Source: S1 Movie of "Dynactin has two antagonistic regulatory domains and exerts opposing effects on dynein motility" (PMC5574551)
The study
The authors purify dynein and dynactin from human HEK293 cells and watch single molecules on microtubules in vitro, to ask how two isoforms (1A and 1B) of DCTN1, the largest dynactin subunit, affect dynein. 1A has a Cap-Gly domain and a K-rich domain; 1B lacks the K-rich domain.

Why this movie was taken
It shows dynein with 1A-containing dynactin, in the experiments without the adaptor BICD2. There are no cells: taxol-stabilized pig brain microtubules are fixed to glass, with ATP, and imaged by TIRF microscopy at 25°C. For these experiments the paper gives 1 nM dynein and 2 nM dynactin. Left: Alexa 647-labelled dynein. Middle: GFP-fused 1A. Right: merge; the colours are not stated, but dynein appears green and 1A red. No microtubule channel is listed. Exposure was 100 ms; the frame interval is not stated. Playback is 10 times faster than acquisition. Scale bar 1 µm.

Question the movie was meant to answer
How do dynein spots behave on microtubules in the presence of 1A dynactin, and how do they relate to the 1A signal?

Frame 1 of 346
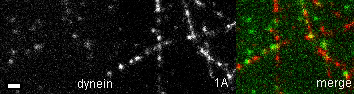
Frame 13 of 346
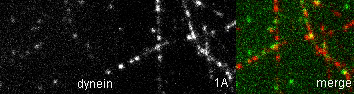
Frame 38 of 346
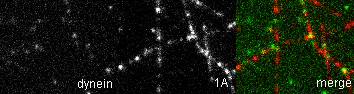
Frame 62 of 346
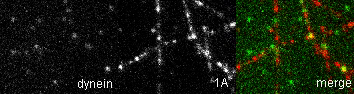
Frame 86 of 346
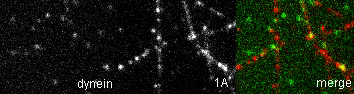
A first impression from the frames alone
Two dyneins travel one way with 1A-dynactin although no BICD2 was added. Frames: the slow dynein (from frame 1) and the faster one (from about 246) each advance by micrometres without clear reversal during the run. A 1A signal moves with each. That 1A can be told apart from fixed 1A in gaps, at frames 217-237 for the slow one and 290-316 for the faster one, while other dyneins stay fixed. Established: isolated human dynein is poorly processive and an adaptor normally activates the dynein-dynactin complex. Inference: 1A-dynactin alone can sometimes support directed movement, or a little co-purified adaptor is present. The single 1A movie has no polarity marker and no dynein-alone control.

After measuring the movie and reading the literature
Dynein moves one way with 1A-dynactin, no adaptor
Two of 18 long-lasting dynein spots in this movie travel more than two micrometres in one direction with 1A-dynactin aboard and no added adaptor, which is what the paper itself reports, counts and names the movie after.

Some tests this claim needs cannot be run on the movie: there is no polarity marker, no dynein-alone or vanadate recording, no frame interval and no assay for hidden adaptors. The paper supplies most of the missing controls, but not the last.

Dynein alone is a weak walker and usually needs dynactin and a cargo adaptor such as BICD2 to travel far. The first reader noticed two dyneins travelling steadily one way with only 1A-dynactin added.

That holds, for 2 of 18 long-lasting dynein spots (plus the fast spot its linking missed). The slow dynein advances 2.40 µm, forward in 30 of 33 ten-frame steps. The fast one covers at least 2.75 µm without reversal. Seven fixed or near-fixed dyneins, measured identically, step forward about half the time and go nowhere. A third dynein moves 0.68 µm in the same direction as the slow one on that filament.

1A travels with both long runners. In the gaps the reader named, extra 1A on the moving dynein is 105 against 11 ± 22 in time-shifted controls for the slow one and 117 against -5 ± 15 for the fast one; off-filament dyneins show no bleed-through. Three results do not support co-movement: the slow dynein's 1A is not resolved after frame 255, the fast one's is not resolved in its first frames, and the third mover shows no clear excess 1A amid dense fixed 1A.

The finding is not new. The movie's legend says 1A induces unidirectional movement; the text gives 15%, 130 nm/s and 1.6 µm and cites this movie; Figure 2 plots it. S1 Table reports none for dynein alone, dynein with BICD2, 1B or the mutants.

The mechanism is untested here. A trace activator in the 1A preparation is not excluded: 1B stops runs even with BICD2, so it cannot reveal one, and a stained gel cannot show traces. Against it, added BICD2 makes runs longer and faster. The slow spot is brighter than the fixed spots and could hold several dyneins; the fast spot is not. The nearest outside paper found about 1% unidirectional dynein with brain dynactin and no BICD2N, even at 80-fold excess; the source authors ascribe the gap to mixed isoforms.

Verdict: a correct reading of the paper's own stated result, with low interest as a discovery.

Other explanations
1. Trace co-purified activator (adaptor, LIS1) in the HEK293 1A preparation. For: a stained gel would not show traces (S1 Fig); I found no mass spectrometry; BICD2 raises the share only from 15% to 17%; 1B cannot exclude it, because 1B gives 0% even when BICD2 is added. Against: added BICD2 lengthens runs from 1.6 to 4.2 µm and speeds them from 130 to 230 nm/s, so most runs are not ordinary BICD2 complexes. Decisive test (adaptor detection in the preparation): cannot be run here. About 25%.
2. Several dyneins per moving spot. For: slow amplitude 185 against 59-132 for fixed spots, 140 against 39-104 in the census; authors liken the motion to multimolecular dyneins. Against: fast spot 111, within the fixed range. Bleaching-step counts not run. About 30% for the slow spot; not exclusive of the main account.
3. Biased or chance diffusion. Against: exponents 1.72 and 2.02 with almost no reversal. Below 2%.
4. Drift, bleed-through, or chance overlap with fixed 1A. Against: still spots, off-filament controls, shifted-track controls. Below 2% for the two long runs; open for the third mover.

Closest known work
PMC5574551, opened: the same finding from the same movie, counted and controlled. Nothing biological is left as new; my additions are only registered two-colour tracking of 2 runs and the point about the 1B control.
PMC4158905, opened, nearest outside paper: recombinant human dynein with pig-brain dynactin stayed at about 1% unidirectional (10 complexes), unchanged at 80-fold excess; about 23% with BICD2N. Differs in the dynactin source; the source authors attribute the gap to mixed 1A/1B. It also notes earlier bead work in which dynactin lengthened dynein travel (King & Schroer 2000; Culver-Hanlon 2006; not opened).
PMC5686545, short passages only: abstract ties processive movement to an adaptor.
PMC5413349, PMC10632352: abstracts only; LIS1/Nde1 acting with dynactin and adaptor.

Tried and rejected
Drift and frame duplication: absent. Bleed-through into 1A: absent at off-filament spots. First 1A test without channel registration under-read the signal and crashed before the main fast-dynein windows; redone. Fast-dynein fits at 241-258, near the crossing, are unreliable, so its run is quoted from 259. Third mover: a first fit lost it; refitted; 1A on it not shown. Slow dynein's 1A after frame 255: not resolved. The census missed the fast spot by its linking limit and its numbers exclude the label corner. Not run: bleaching-step counting.

